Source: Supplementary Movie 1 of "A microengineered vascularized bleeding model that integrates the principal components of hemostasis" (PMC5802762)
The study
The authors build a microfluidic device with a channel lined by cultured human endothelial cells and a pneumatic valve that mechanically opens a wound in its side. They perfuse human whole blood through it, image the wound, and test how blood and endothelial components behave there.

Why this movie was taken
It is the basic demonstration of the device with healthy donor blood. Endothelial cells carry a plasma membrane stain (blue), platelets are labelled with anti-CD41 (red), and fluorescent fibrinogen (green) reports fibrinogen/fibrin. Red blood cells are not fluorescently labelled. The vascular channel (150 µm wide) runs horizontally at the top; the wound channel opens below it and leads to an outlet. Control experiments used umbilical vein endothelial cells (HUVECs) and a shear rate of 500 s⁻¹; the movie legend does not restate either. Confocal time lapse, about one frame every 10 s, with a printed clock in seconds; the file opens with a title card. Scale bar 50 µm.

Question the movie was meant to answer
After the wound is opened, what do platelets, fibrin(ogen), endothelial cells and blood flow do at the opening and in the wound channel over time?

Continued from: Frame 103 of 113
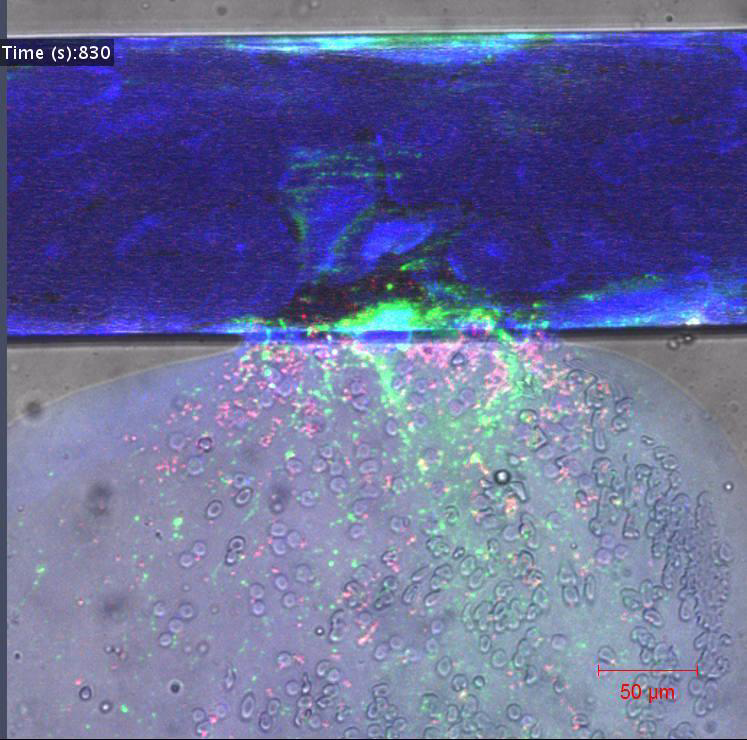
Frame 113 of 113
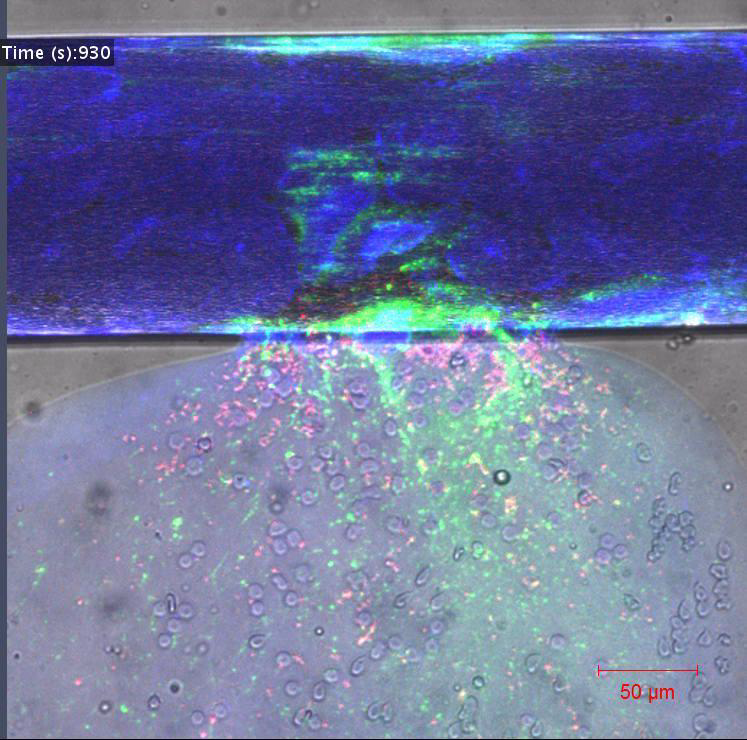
The wound reaches near-complete hemostasis: whole blood no longer escapes visibly, while the vessel still carries fast flow. Mobile red cells thin out by 850 s, briefly reappear downstream around 860-880 s, then largely clear by 930 s. The far edge beside the main platelet mass empties last, with a few stretched cells still passing at 910 s, so a thin leak lingers there after the other half has closed. Many of the remaining round cells hold exactly the same positions, so they are stuck or trapped rather than leaking. Because most loose cells clear without replacement, plasma may still seep through pores too small for red cells, though residual drainage could do the same.

Fibrinogen signal in the plug thickens most where the leak passed through the break between platelet clusters, while the arm below the remnant and the CD41 signal change little. Fibrin therefore probably completes the seal within a platelet scaffold built earlier. Fibrinogen also builds up on the vessel walls, the endothelial borders and the flow-aligned strands, without visibly occluding the lumen. The endothelial gap shows no repair.

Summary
Platelets build an early, porous plug, and fibrin probably reinforces it, limiting blood loss while the vessel stays open. At 10 s, endothelium lines most of the channel except a wedge about 75 µm long beside the wound, probably the tear itself. Red cells escape through the mouth by 40 s, and CD41-positive platelets are caught there by 50-60 s and cluster by 70-80 s, probably through local activation and αIIbβ3-fibrinogen bridging. The leak slows around 120-130 s, then reopens as a shifting jet; at 300 s blood still leaves by several routes. Fibrinogen signal then builds on the endothelial remnant at the lip and on the opposite vessel wall (300-440 s), spreads into the plug by about 490 s and forms two arms along or beside the leak paths by 690 s. The main platelet mass stops growing at about 400-450 s, but platelets keep accumulating in the other half, where the leak closes by about 810 s. By 930 s no stream of escaping red cells is visible. Seepage of plasma remains possible. The inner margin of the endothelial gap hardly moves after 10 s, and the gap is not repaired.

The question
The movie answers the question partly. It clearly shows the order: red-cell escape and platelet capture (frames 26-27), a leaky platelet plug (frames 32-50), fibrinogen build-up on the lip and within the plug (frames 64-89), and near-complete arrest of red-cell loss with vessel flow preserved (frames 103-113). Endothelial remnants at the tear collect fibrinogen. It does not prove that fibrin closes the leak: platelets still gather in the closing half, the label also marks fibrinogen on platelets, no mesh is clearly resolved, pressure and outflow are not measured, and flow outside the focal plane is unseen. The companion movies suggest that both parts matter. Hemophilia A blood packs the mouth with platelets but shows little fibrinogen signal there, and blood cells still leave after 2,000 s; with von Willebrand factor blocked, bleeding recurs despite dense fibrinogen signal. Single movies cannot show how repeatable this is.

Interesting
First, fibrinogen deposits on surviving endothelium away from the gap: on the wall opposite the wound from about 300-440 s, on cell borders and the wall beside the mouth from about 410-440 s, and as flow-aligned strands from about 740 s. Injured or activated cells may spread coagulation beyond the wound. The deposition is clear; its cause is uncertain. Blocking tissue factor or thrombin, and staining for fibrin and von Willebrand factor, would test this; the same stain would show whether the brief CD41-positive thread at 160-200 s is a von Willebrand factor string.

Second, the dense haze favours a sheltered lane between leak streams, downstream of the densest platelets. Slow flow may retain thrombin there. I am moderately confident in the pattern, less in the mechanism. A thrombin sensor with flow tracking, at several driving pressures, would test it.

Third, the leak nearly stops at 120-130 s, then reopens along moving routes without visible loss of platelet clusters, and it slackens and recovers again near 410 s. Loosely held platelets may shift and open pores, though pressure changes are possible. I am fairly sure of the reopening, not its cause. Fast three-dimensional imaging with pressure recording, with and without P2Y12 inhibition, could separate these.

